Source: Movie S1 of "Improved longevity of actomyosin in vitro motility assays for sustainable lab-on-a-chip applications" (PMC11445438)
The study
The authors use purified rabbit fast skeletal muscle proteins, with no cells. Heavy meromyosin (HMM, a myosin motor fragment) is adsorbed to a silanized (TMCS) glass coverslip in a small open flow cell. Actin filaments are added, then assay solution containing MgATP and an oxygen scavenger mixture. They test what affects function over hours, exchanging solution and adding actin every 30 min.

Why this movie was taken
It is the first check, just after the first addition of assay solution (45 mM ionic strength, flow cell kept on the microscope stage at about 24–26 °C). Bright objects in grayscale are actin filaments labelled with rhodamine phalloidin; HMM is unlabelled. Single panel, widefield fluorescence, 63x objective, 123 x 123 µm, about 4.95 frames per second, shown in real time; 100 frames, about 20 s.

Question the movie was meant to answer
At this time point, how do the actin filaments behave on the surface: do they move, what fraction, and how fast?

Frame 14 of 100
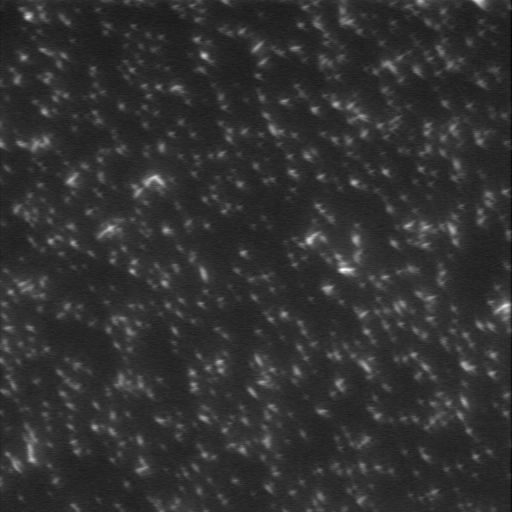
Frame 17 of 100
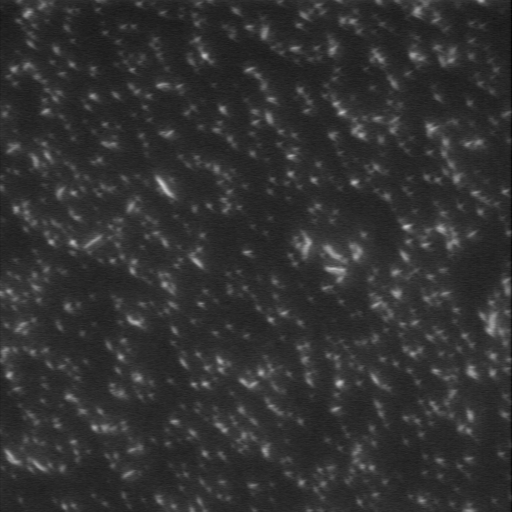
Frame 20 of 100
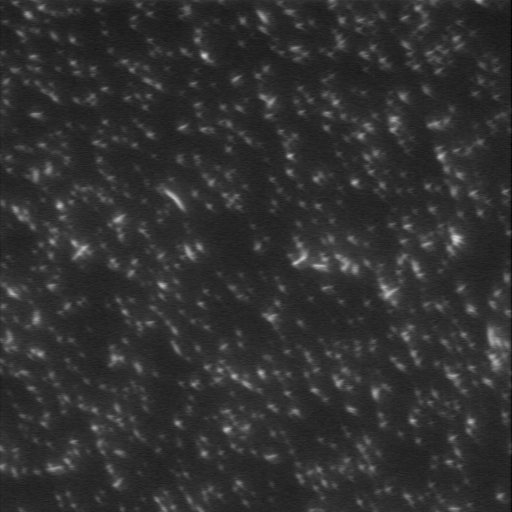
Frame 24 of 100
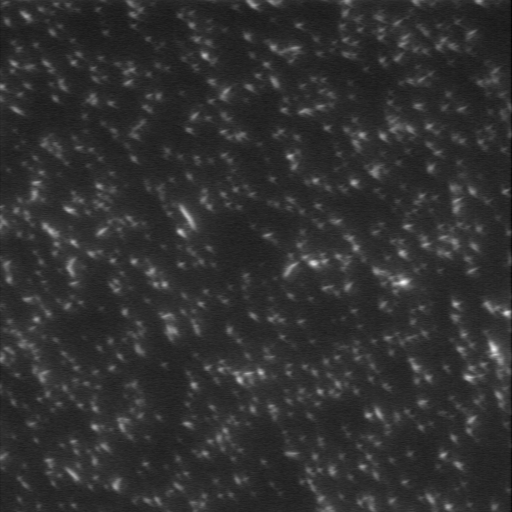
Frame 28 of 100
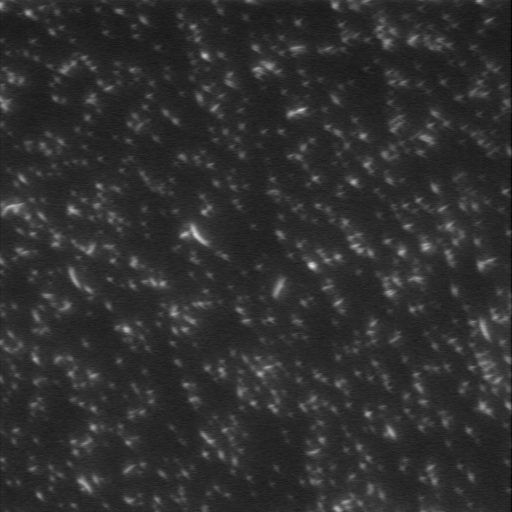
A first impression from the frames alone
One filament appears to stall repeatedly while a comparable neighbour does not. Linking my notes across the sheets, the rod held at about frames 22-30 and 40-46 looks like the same one that creeps in a merged pair near frames 50-55, compacts before turning near frames 57-60, slides as the midline rod, and bunches again at the end. The long filament left of the clearing, of similar length, keeps sliding from about frame 17 to 100 with only brief slowing. If the identity holds, stalling may travel with the filament: a detached damaged HMM carried along, damaged actin, or a poorly aligned partner. The stall sites differ and nothing visible remains at the first one. Random dead heads on the glass remain the simplest alternative, and two filaments are too few to decide. Identity through crossings is inference.

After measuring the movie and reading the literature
Gliding actin filaments snag, bunch up, slide on
One actin filament stops twice, curls into a dot for one to two seconds and slides on, but at least two others of the 70 bright moving filaments tracked do the same and repeat stops are no commoner than chance, so nothing here shows that stopping belongs to that particular filament.

The cause of the stops cannot be tested in these movies: the motors are unlabelled, and no run with blocking actin or cleaned HMM is available. What can be tested is whether the stops happen, and whether they cluster on particular filaments.

They happen. One actin filament slides in, shrinks to a bright dot in frames 22-30, unfurls, slides at about 6 um/s, shrinks again in frames 40-46 and unfurls. Total light barely changes between rod and dot, so it folds on the surface. Two stalls are secure, not four or five. The creep at frames 50-55 is two overlapping filaments, after which identity is uncertain, and the final bunch is the rod meeting a dot that was already there. The comparison filament is about twice as bright early on and also slows, so it is not a fair match.

They do not visibly cluster. I counted 46 stalls in 70 moving bright tracks; 11 tracks have two or more, against 10.5 expected. By eye three of the 11 are clear double stalls, including the focal filament, three plausible, three doubtful and two tracker errors. Filaments that have stalled once stall again at 1.32 times the earlier rate (0.74-2.34), or 1.08 (0.77-1.48) in the larger set. One dispersion statistic did exceed chance; I suspect broken tracks but did not prove it. Dots that open into rods also appear in the 4 h and 8 h movies, one checked in each.

The best explanation is random snagging on the surface, probably by inactive heads, with motors behind pushing the filament into a loop. Supporting this, headings usually change across stalls (median 82 degrees against 21), and the authors used neither standard clean-up step. Against it, the focal filament leaves both stalls on roughly its old heading, and other filaments crossed its second site freely, although that check is too coarse to decide. Reuse of stall sites is only slightly above chance (9 against 3.9 within 3 pixels).

The figures and passages of the source paper that I read do not mention pauses; the plot in Fig. S9 could not be opened. The nearest paper shows pauses of actin on HMM mixed with a strongly binding myosin; dead heads and buckling of pinned filaments are also in print. What remains new is a null count. A rare stall-prone filament is not excluded, since a 5% class would be missed. Low interest.

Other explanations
1. Stalling travels with the filament (carried damaged HMM, damaged actin, aligned partner): about 0.07. For: two clear stalls of one filament, at least two other clear double stallers, point estimates of later/first rate all above 1, over-dispersion statistic. Against: repeat counts at expectation in S1, S2 and S3; all rate-ratio intervals include 1; long-track variance/mean 0.87, p=0.78. Power is limited: 48% for a 10% subclass with tenfold rate, 66% for 30% with fivefold, 17% for 10% with fivefold, 3% for 5% with tenfold. A rare prone class is not excluded. 
2. Weak motor holding or collisions with neighbours: about 0.1. For: crowding at onset of stall 1 (f20-22) and around f49-55. Against: stall 2 begins with no visible neighbour touching. Unlabelled objects cannot be seen. 
3. Imaging artefact: <0.05 for the two secure stalls (neighbours keep moving, intensity conserved); likely for the last bunch and part of the f50-55 creep, which involve overlaps.

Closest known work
Nearest: PMC5524339 (passages opened): actin on skeletal HMM plus traces of a strongly binding mutant myosin alternates pauses with constant-speed runs. Same stop-and-go; there the binder was added on purpose. 
PMC6494787 (passages opened; shares author A. Mansson by its header): dead HMM heads; blocking actin or affinity purification raises the motile fraction. Same suspected cause; the passages read count motile fraction, not pauses. 
PMC9719553 (passages opened): gliding microtubules pinned at the tip bend, spiral and break. Same mechanics, other filament. 
PMC12056559 (passages opened): simulated pinned actin on myosin; says surface defects or inactive motors can pin filaments, citing Bourdieu 1995. Pinning there is permanent. 
Left as new: only the per-filament repeat count, which is a null result.

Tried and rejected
Against my reading: a chi-square-like dispersion statistic exceeded chance in S1 (1.47, p=0.018; 1.57, p<0.001) and S2 (1.85, p=0.005), not S3 (1.20, p=0.07). I think short tracks that end near stalls inflate it, but I did not prove that; the long-track test (p=0.78) and the later-against-first rate test were added afterwards and are null. Site reuse: borderline at 3 px only. Stall rate by brightness in S1: dim 0.120, bright 0.124/s; 0.114 and 0.132 at the lower threshold (no clear dependence), but S2 shows 0.033 against 0.162 and S3 0.020 against 0.033, so bright objects may stall more there. Passage through the focal sites is too coarse to test. Terminal third bunch rejected as overlap. One seed for the left filament failed, replaced in a check. Tracking errors are real: of 11 double-stall tracks 2 are split single stalls and 3 doubtful.

